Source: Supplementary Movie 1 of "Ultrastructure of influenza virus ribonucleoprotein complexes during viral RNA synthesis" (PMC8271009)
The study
The authors purify ribonucleoprotein complexes (vRNPs: viral genomic RNA, nucleoprotein and RNA polymerase) from influenza A virions (A/Puerto Rico/8/34), let them make RNA in a tube with an ApG primer, and image the vRNPs and associated RNA by high-speed atomic force microscopy (HS-AFM) and cryo-electron microscopy.

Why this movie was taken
To probe the nature of a looped RNA found associated with some vRNPs. After the reaction, the sample was placed on bare mica and scanned in buffer, without fixation or staining, in tapping mode. RNase A, which digests single-stranded RNA, was added to the liquid chamber during imaging (final 0.5 μg/mL); the moment of addition is not marked in the frames. Single panel, no fluorescent markers: the image is surface topography, with brighter meaning higher. vRNPs are the large, tall bodies; RNA is thin and low. Scan area 300 × 300 nm, two images per second, 120 s in total; no printed clock or scale bar.

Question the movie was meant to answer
What, if anything, happens to the looped RNA and its association with the vRNP when RNase A is present?

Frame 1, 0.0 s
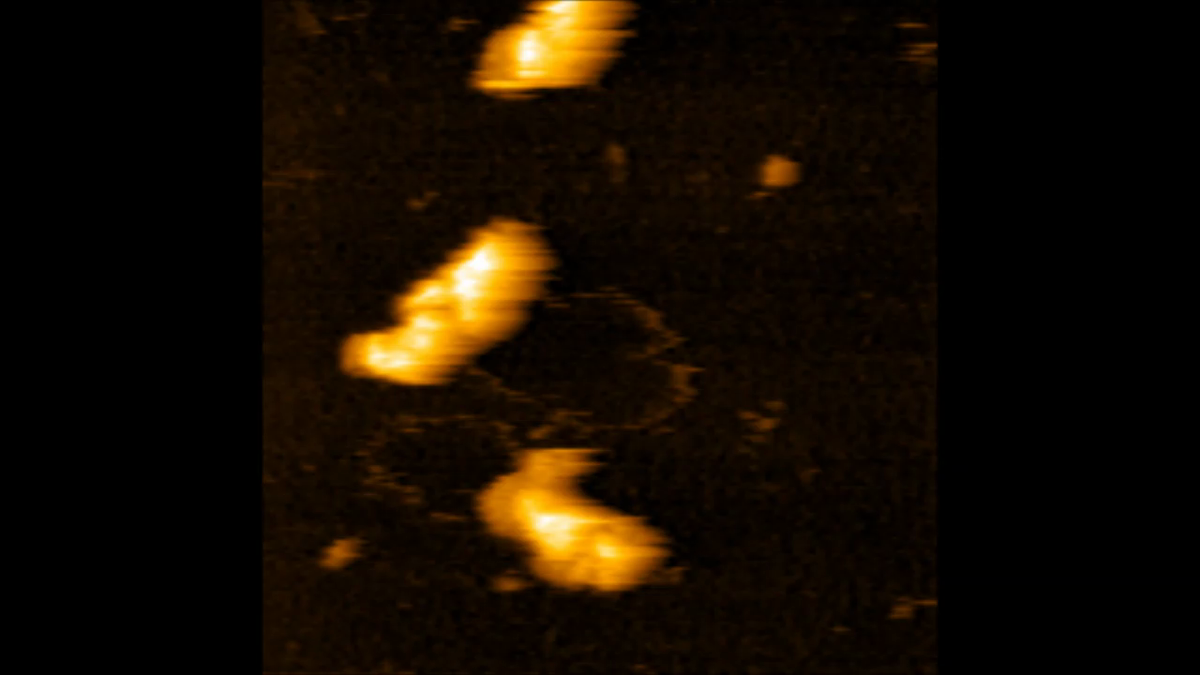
Influenza vRNPs are the working units of the viral genome: each packages one negative-sense RNA segment along many nucleoprotein copies in a double-helical rod, with the polymerase holding both RNA ends at one tip. From other work, the resident polymerase copies the template as it moves past the nucleoprotein, and the rod re-forms behind it. In this reaction, an ApG primer started synthesis before imaging.

Three vRNPs lie on the mica, one cut off by the scan edge. The central one is a rod roughly 110 nm long, with an uneven crest that probably reflects its nucleoprotein packing; its apparent width is inflated by the tip. A thin, low strand leaves one flank near an end of this rod, arcs out about 70 nm and returns toward the opposite end, so the looped RNA is still largely intact, though patchily traced. It is far too low to be nucleoprotein-coated, which fits largely naked RNA, probably product. A fainter second arc lies near the lower, bent vRNP; its ownership is unclear.

RNase A will test the loop's nature: accessible single-stranded RNA should be cut, whereas duplex or protein-protected RNA should resist. Whether the enzyme is already present cannot be told, and no digestion is evident yet.

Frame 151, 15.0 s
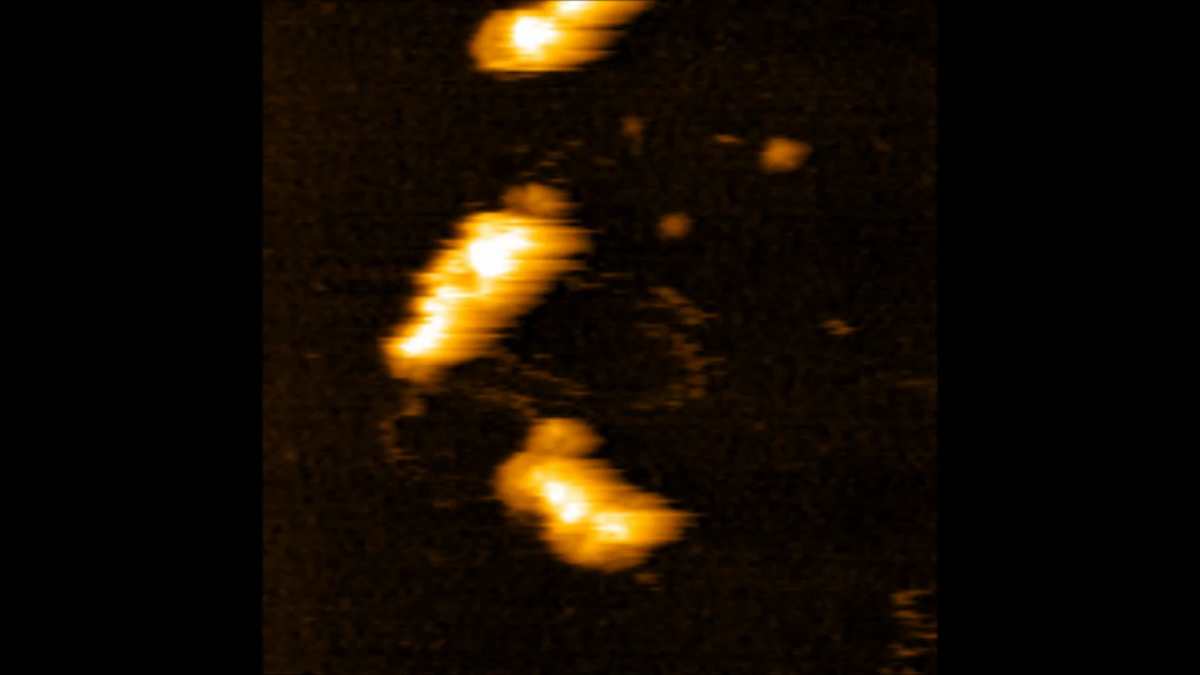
The looped RNA on the central vRNP stays attached and moves rather than being digested. Its arc smears and shifts at 2.5–5 s, then is traced again at much the same reach from about 6 s. A cut strand would not be expected to recover its path like this, so the RNA is probably flexible and only loosely held on the mica, lifting or sliding between scans. The gaps at 15 s are within that flicker. Either RNase A has not yet arrived or acted, or the strand is resisting it.

The second RNA also persists: at 2.5–7.5 s it reaches the flank of the lower vRNP, but it also passes close to the central rod's lower end, so it could be a loop or a bridge.

The lower vRNP's terminal knob comes off and goes back: at 13.2 s it lies clear of the rod, at 13.5 s it touches it again and by about 14 s it is reseated, so it is only weakly held. The central vRNP straightens its bent lower end by 3.0 s, and a similar knob, glimpsed at its opposite tip in the first seconds, is steady from about 7 s. Either knob could be polymerase or a terminal group of nucleoproteins; height alone cannot distinguish them.

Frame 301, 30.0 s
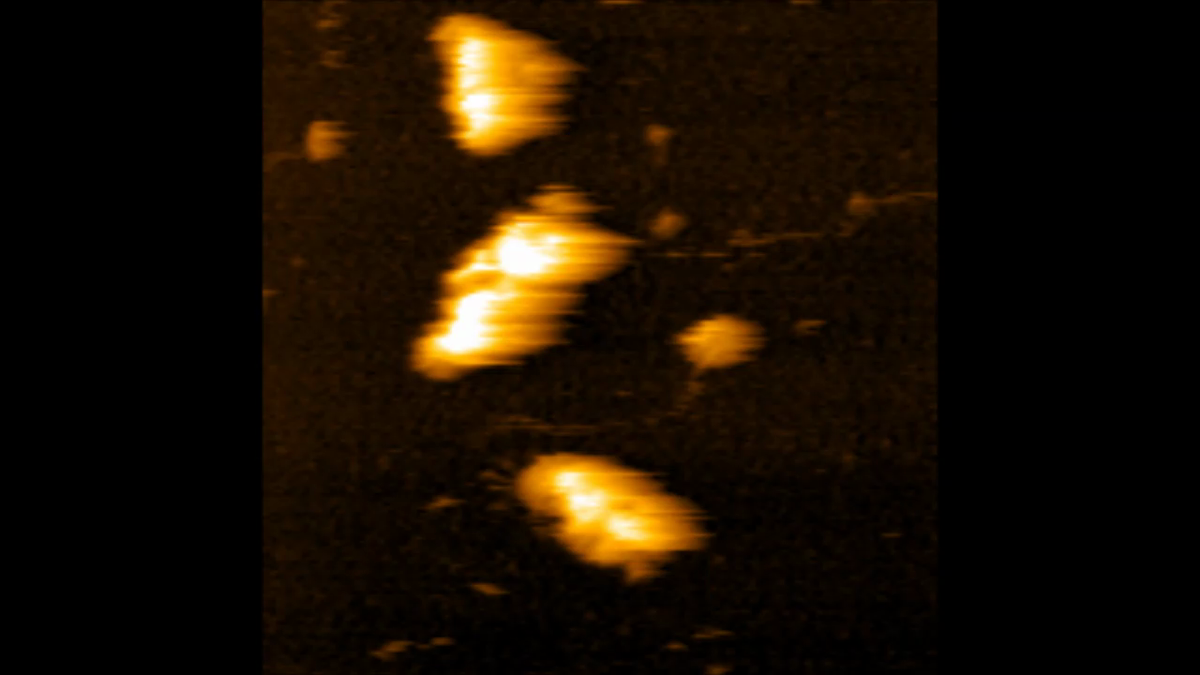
The closed RNA loop on the central vRNP opens between 19.5 and 21.0 s, while the vRNPs persist. Its far side is still curved at 19.5 s and broken up at 20.1 s; by 21.0 s an extended strand runs instead from the rod's upper flank past the scan edge, with about 150 nm in view. One end is therefore still held. A single RNase A cut would do this, but so could one end slipping off or scanning pulling it free. At 23.1 s a second, short arc leaves the same flank, so another arm may remain too. The RNA is not broken down: at 29.7–30 s the strand is traced again from near the rod's upper end.

The lower vRNP loses its knob at 18.0 s, when the knob smears along the scan direction and a matching particle appears about 110 nm away, so the scanning tip probably dragged it off. From 19.2 s a thin strand joins this particle to the lower vRNP's opposite tip, most clearly at 21.0 s. The knob therefore probably binds the second RNA, as polymerase or a nucleoprotein cluster would, and that RNA looks like the lower vRNP's own loop rather than a bridge. Tip force so shortly beforehand makes a mechanical opening of the central loop plausible as well.

The upper vRNP pivots into view, and the central rod, its own knob retained, develops a notch mid-length.

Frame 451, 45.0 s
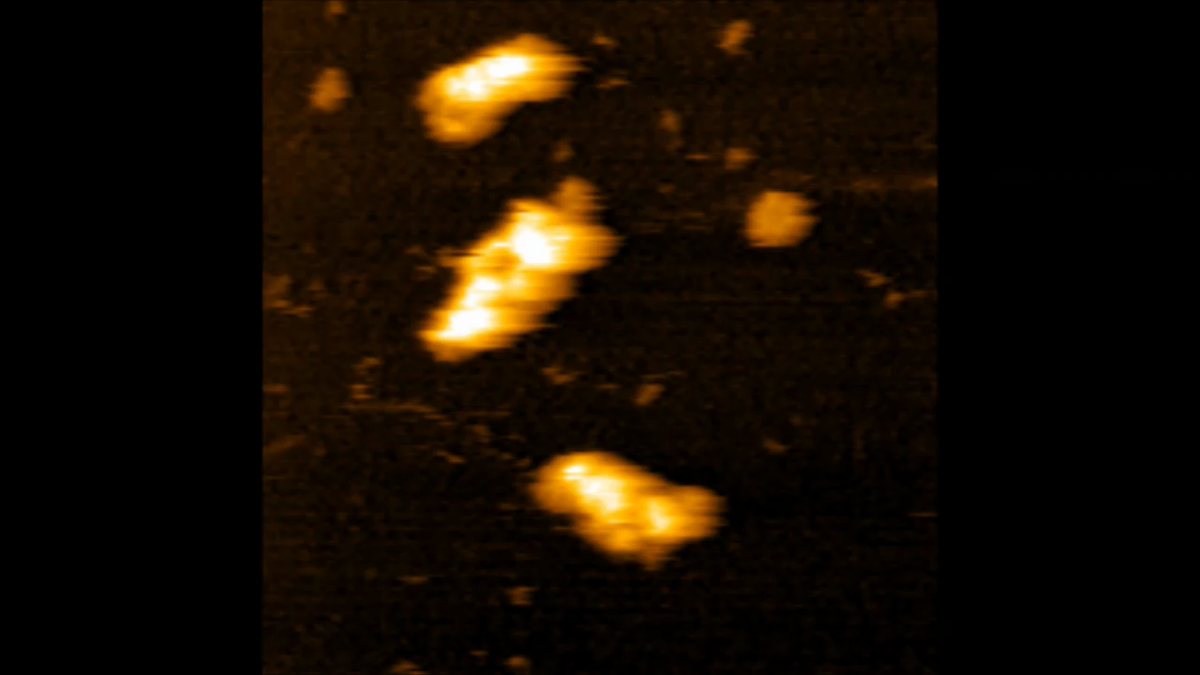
The opened RNA on the central vRNP survives this interval, so no progressive digestion by RNase A is visible. It is traced from the rod's upper flank to the scan edge, over about 140 nm, at 31.2 s, 43.2–43.5 s and 44.7 s. In between it drops to scraps and granules (42.0–42.6 s), and at 45.0 s only a faint distal segment remains. The full path has come back from such a loss within about a second, so the gaps fit RNA lifting off the mica better than cutting. Whether the enzyme is present is still unknown.

The second RNA links the shed particle to the tip of the lower vRNP at 31–35 s. That link breaks between 35.1 and 36.0 s, when a strand of similar visible length extends from the same tip in the opposite direction; it stays there, patchily, to 45 s. The RNA probably came free of the particle, or was cut near it, and swung over while still held by this vRNP. The particle, now without a visible strand, barely moves.

The upper vRNP pivots and from about 40 s shows a low lobe with a central dip at its lower end, possibly a terminal nucleoprotein loop. The lower vRNP bends into two lobes from about 37 s.

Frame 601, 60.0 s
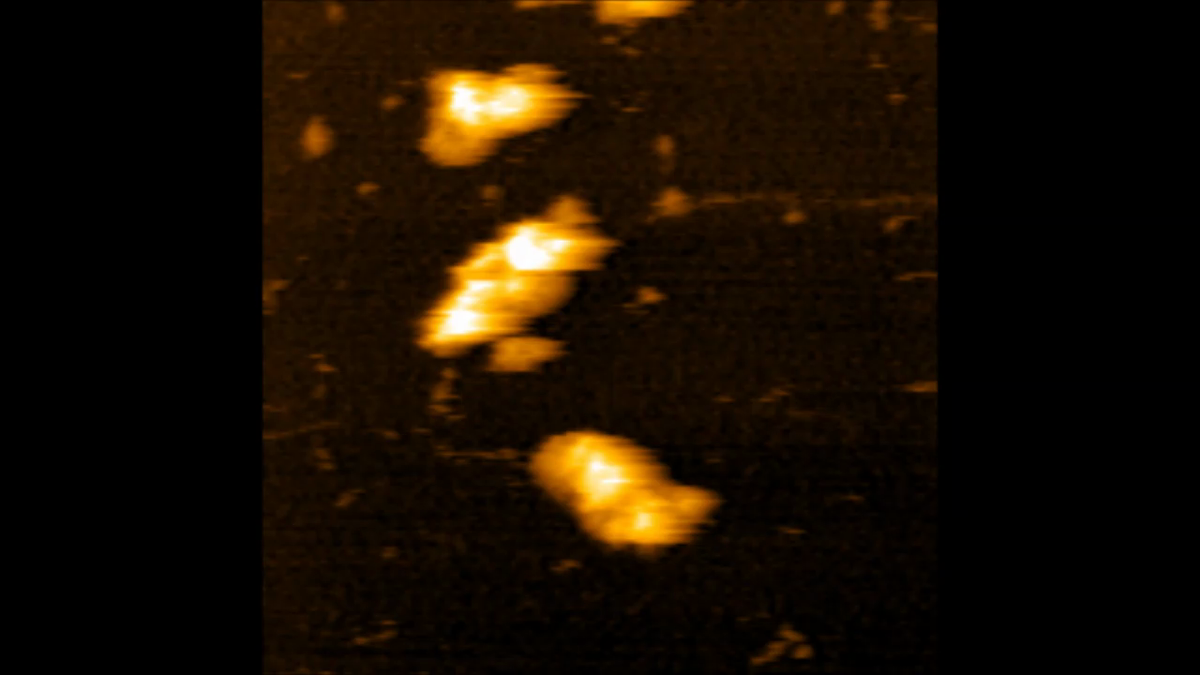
The opened RNA on the central vRNP still shows no digestion: it is traced from the rod's upper flank to the scan edge at 46.2, 48.6, 55.2, 57.6 and 59.1 s, about 150 nm, so its loss at 45 s was poor adhesion or tracking. By 60 s the stretch nearest the rod is missing again, which alone cannot show a cut. The second RNA likewise keeps returning from the lower vRNP's tip, as at 49.2, 51.6 and 57.0 s. RNase A may be absent, or may have made only limited cuts; the scattered granules could be fragments, adsorbed enzyme or other protein.

The shed particle slides across the mica from about 47 s, reaches the central vRNP's lower flank by about 54 s and remains there at 60 s. A slight central dip in some scans would suit polymerase or a small nucleoprotein ring, but contact does not prove binding.

The upper vRNP keeps its dimpled low lobe, elongates to the scan edge at 57.6–58.2 s, then becomes wedge-shaped, with another tall body beyond it by 60 s: either a neighbour arriving or a piece separating.

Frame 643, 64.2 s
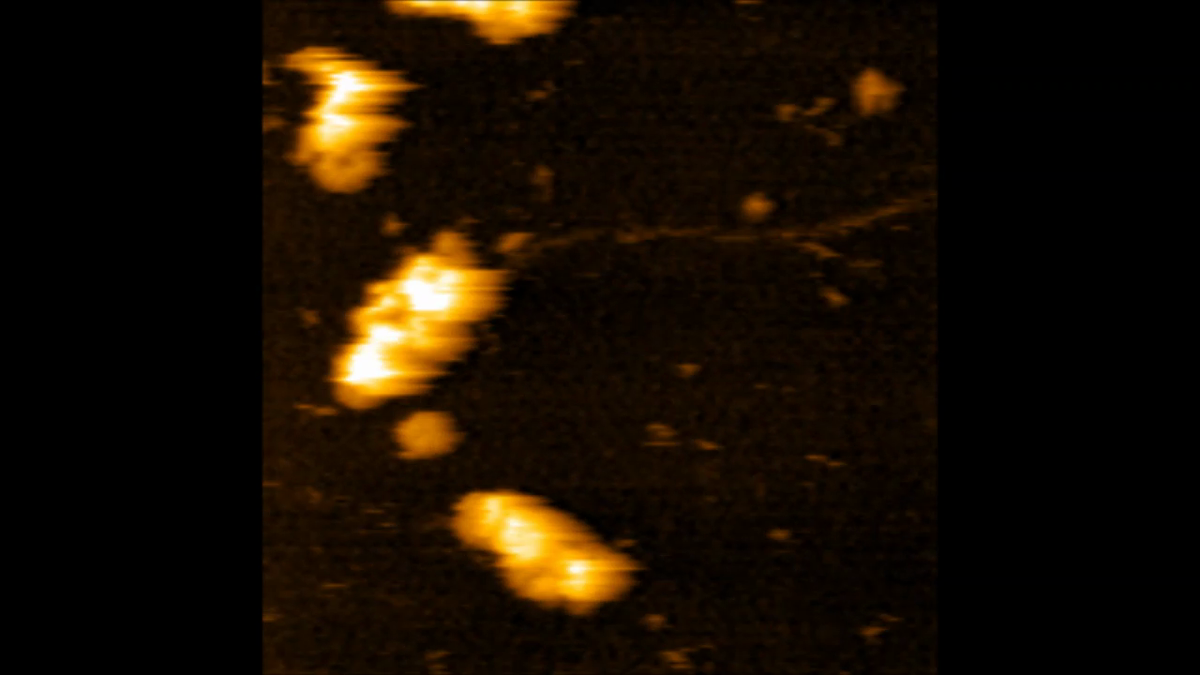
The opened RNA on the central vRNP is still long and connected at 64.2 s, so RNase A has not degraded it. The strand is patchy at 60.6 and 61.5 s but traced from rod to scan edge at 61.2 s, and at 64.2 s it runs from close to the rod's knobbed upper end to the scan edge, about 190 nm. The longer visible length comes largely from sample drift, which shifts most bodies together, so it is not evidence of synthesis. The second RNA extends from the lower vRNP's tip at 61.2–62.1 s, then fades, probably lifting off the mica again.

The shed particle slides from the central rod's flank to its lower tip by 62.1 s and stands just clear of it at 64.2 s, a few nanometres away. It is therefore not firmly bound, but it has not left either; a weak or surface-limited association would look like this.

The upper vRNP moves beyond the shared drift, rotating and bending into a kinked rod. It keeps the low lobe with a central dip at its lower end, clearest at 64.2 s. This could be the terminal nucleoprotein loop known from other vRNP structures, but polymerase cannot be excluded.

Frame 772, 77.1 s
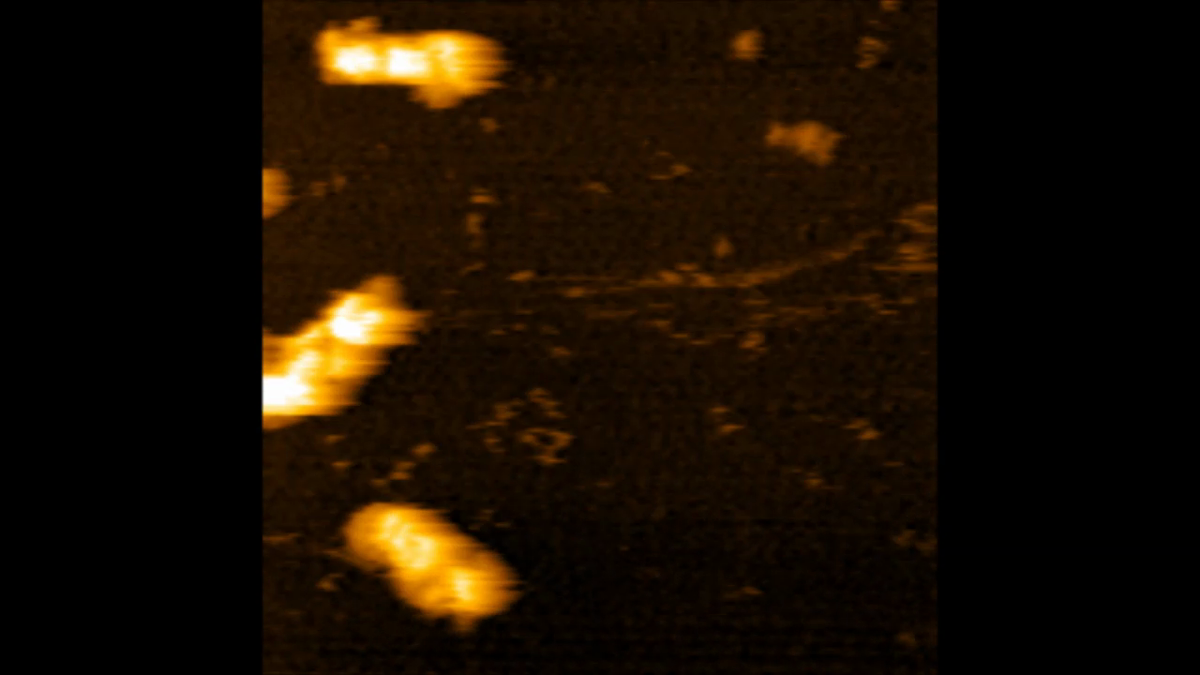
The opened RNA on the central vRNP is still long and attached, so RNase A has yet to produce clear digestion. It is traced to the rod's flank, or within a few nanometres of it, at 65.1, 69.0 and 72.0 s, and again at 76.5 s, when it leaves the flank, kinks and runs to the scan edge. The rod-proximal gaps at 66.6, 70.5 and 77.1 s are therefore probably lifting. At 68.1 s its far end lies inside the scan, giving about 200 nm in all, close to the original loop's traceable contour of 170–190 nm; this fits opening near one end with little loss. A short side arm then could be a folded or base-paired stretch, or movement during the scan. A second strand of about 80 nm lies beside the distal part at 69.0 s, and parallel traces return at 77.1 s.

The second RNA leaves the lower vRNP's tip clearly at 66.4 s; afterwards only scraps show. Low granules and a tiny ring nearby could be RNA fragments or adsorbed protein.

The shed particle repeatedly touches and leaves the central rod's lower tip until both reach the scan edge near 75 s, a weak but lasting association. The upper vRNP curls and mostly exits, partly through drift, while the body beyond it comes into view as a lobed rod about 80 nm long, favouring a neighbouring vRNP over a broken piece.

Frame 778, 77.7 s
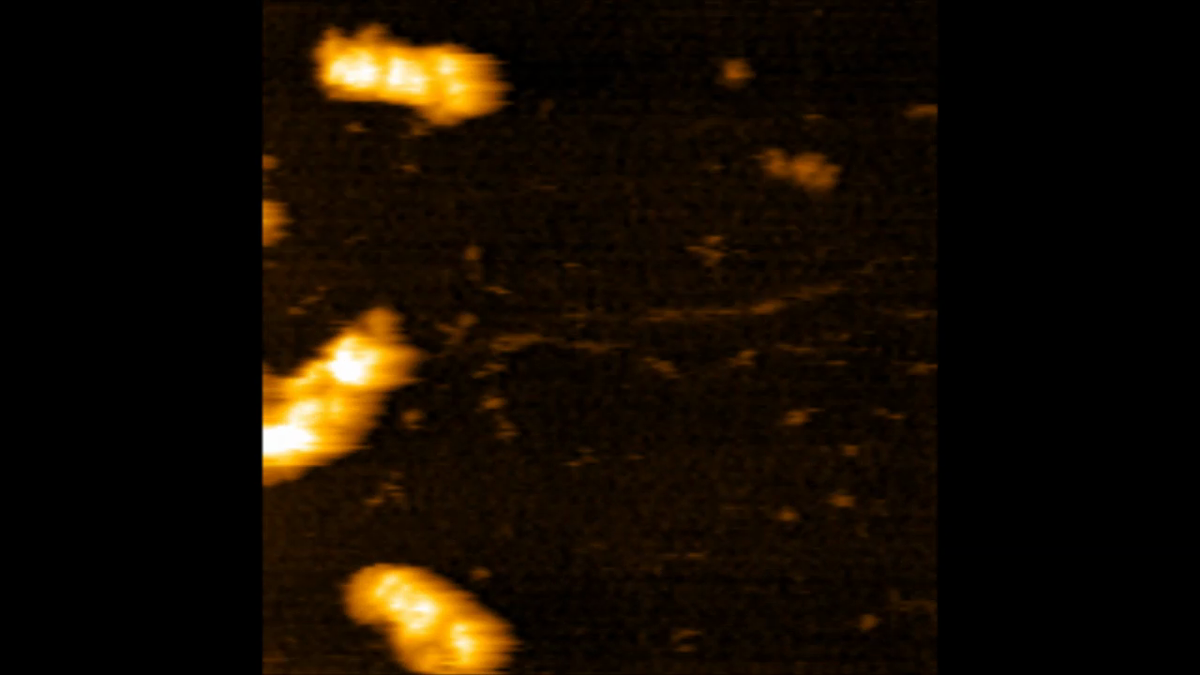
The long RNA beside the central vRNP is still present but patchier, and this half-second gives no firm evidence of cutting by RNase A. Its distal stretch keeps its gentle curve and moves with the shared drift. Nearer the rod, a separate segment now follows the lower of the two earlier traces, with scraps between it and the rod's upper end. The strand may have been cut between these pieces, but a flexible RNA partly off the mica would leave the same gap, so continuity and attachment both remain unproven.

The tiny ring and its neighbouring granules are not found where drift should have carried them, so they were probably weakly adsorbed, whether RNA or protein. The faint thread at the lower vRNP's tip is also lost.

The vRNPs keep their lobed crests and the central one its knob. Their apparent stretching comes from drift that grows down the scan, not from helix extension, and the lower rod is now clipped by the edge.

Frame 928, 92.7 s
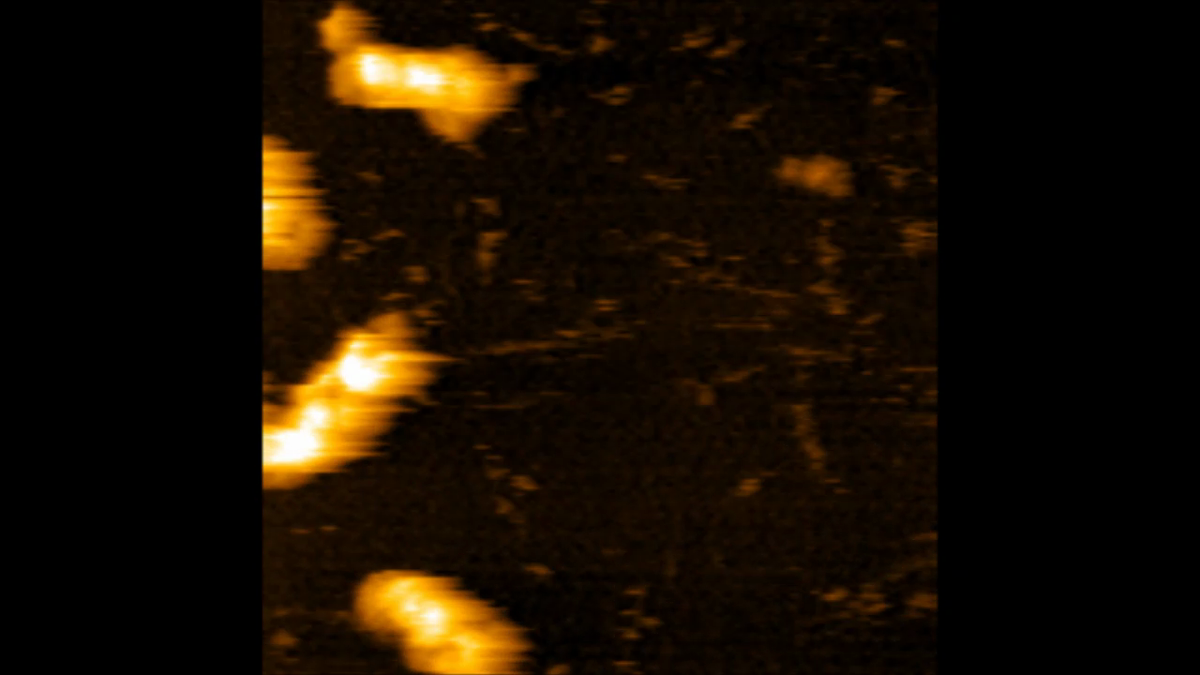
The RNA beside the central vRNP shows itself as two strand paths that move independently, and both stay long. At 84.0 s they lie side by side: one runs about 235 nm from near the rod's flank to the scan edge, the other about 150 nm beyond it. At 86.1–86.7 s the first sags from the flank in a deep arc while the other keeps its gentle curve. Together they are about twice the loop's original contour, so some of this RNA must have come from beyond the scan, from another molecule or from the vRNP itself. Forks at 81.0 and 90.0 s are then probably crossings, though a base-paired contact remains possible. By 92.7 s a short stretch near the rod, an isolated distal piece and many scraps remain. RNase A cutting would fit, but similar losses have reversed before. Low granules have become about a third more numerous since 80 s; they could be fragments, enzyme or other protein.

A vRNP re-enters at the scan edge from 80.1 s, moving beyond the drift; its low lobe with a central dip suggests the upper vRNP returning. The neighbouring lobed rod extends a terminal knob by 82.2 s, which persists. A body at the edge at 79.2–85.2 s, as tall as the shed particle and just beyond the central rod's lower tip, is probably that particle; it then disappears.

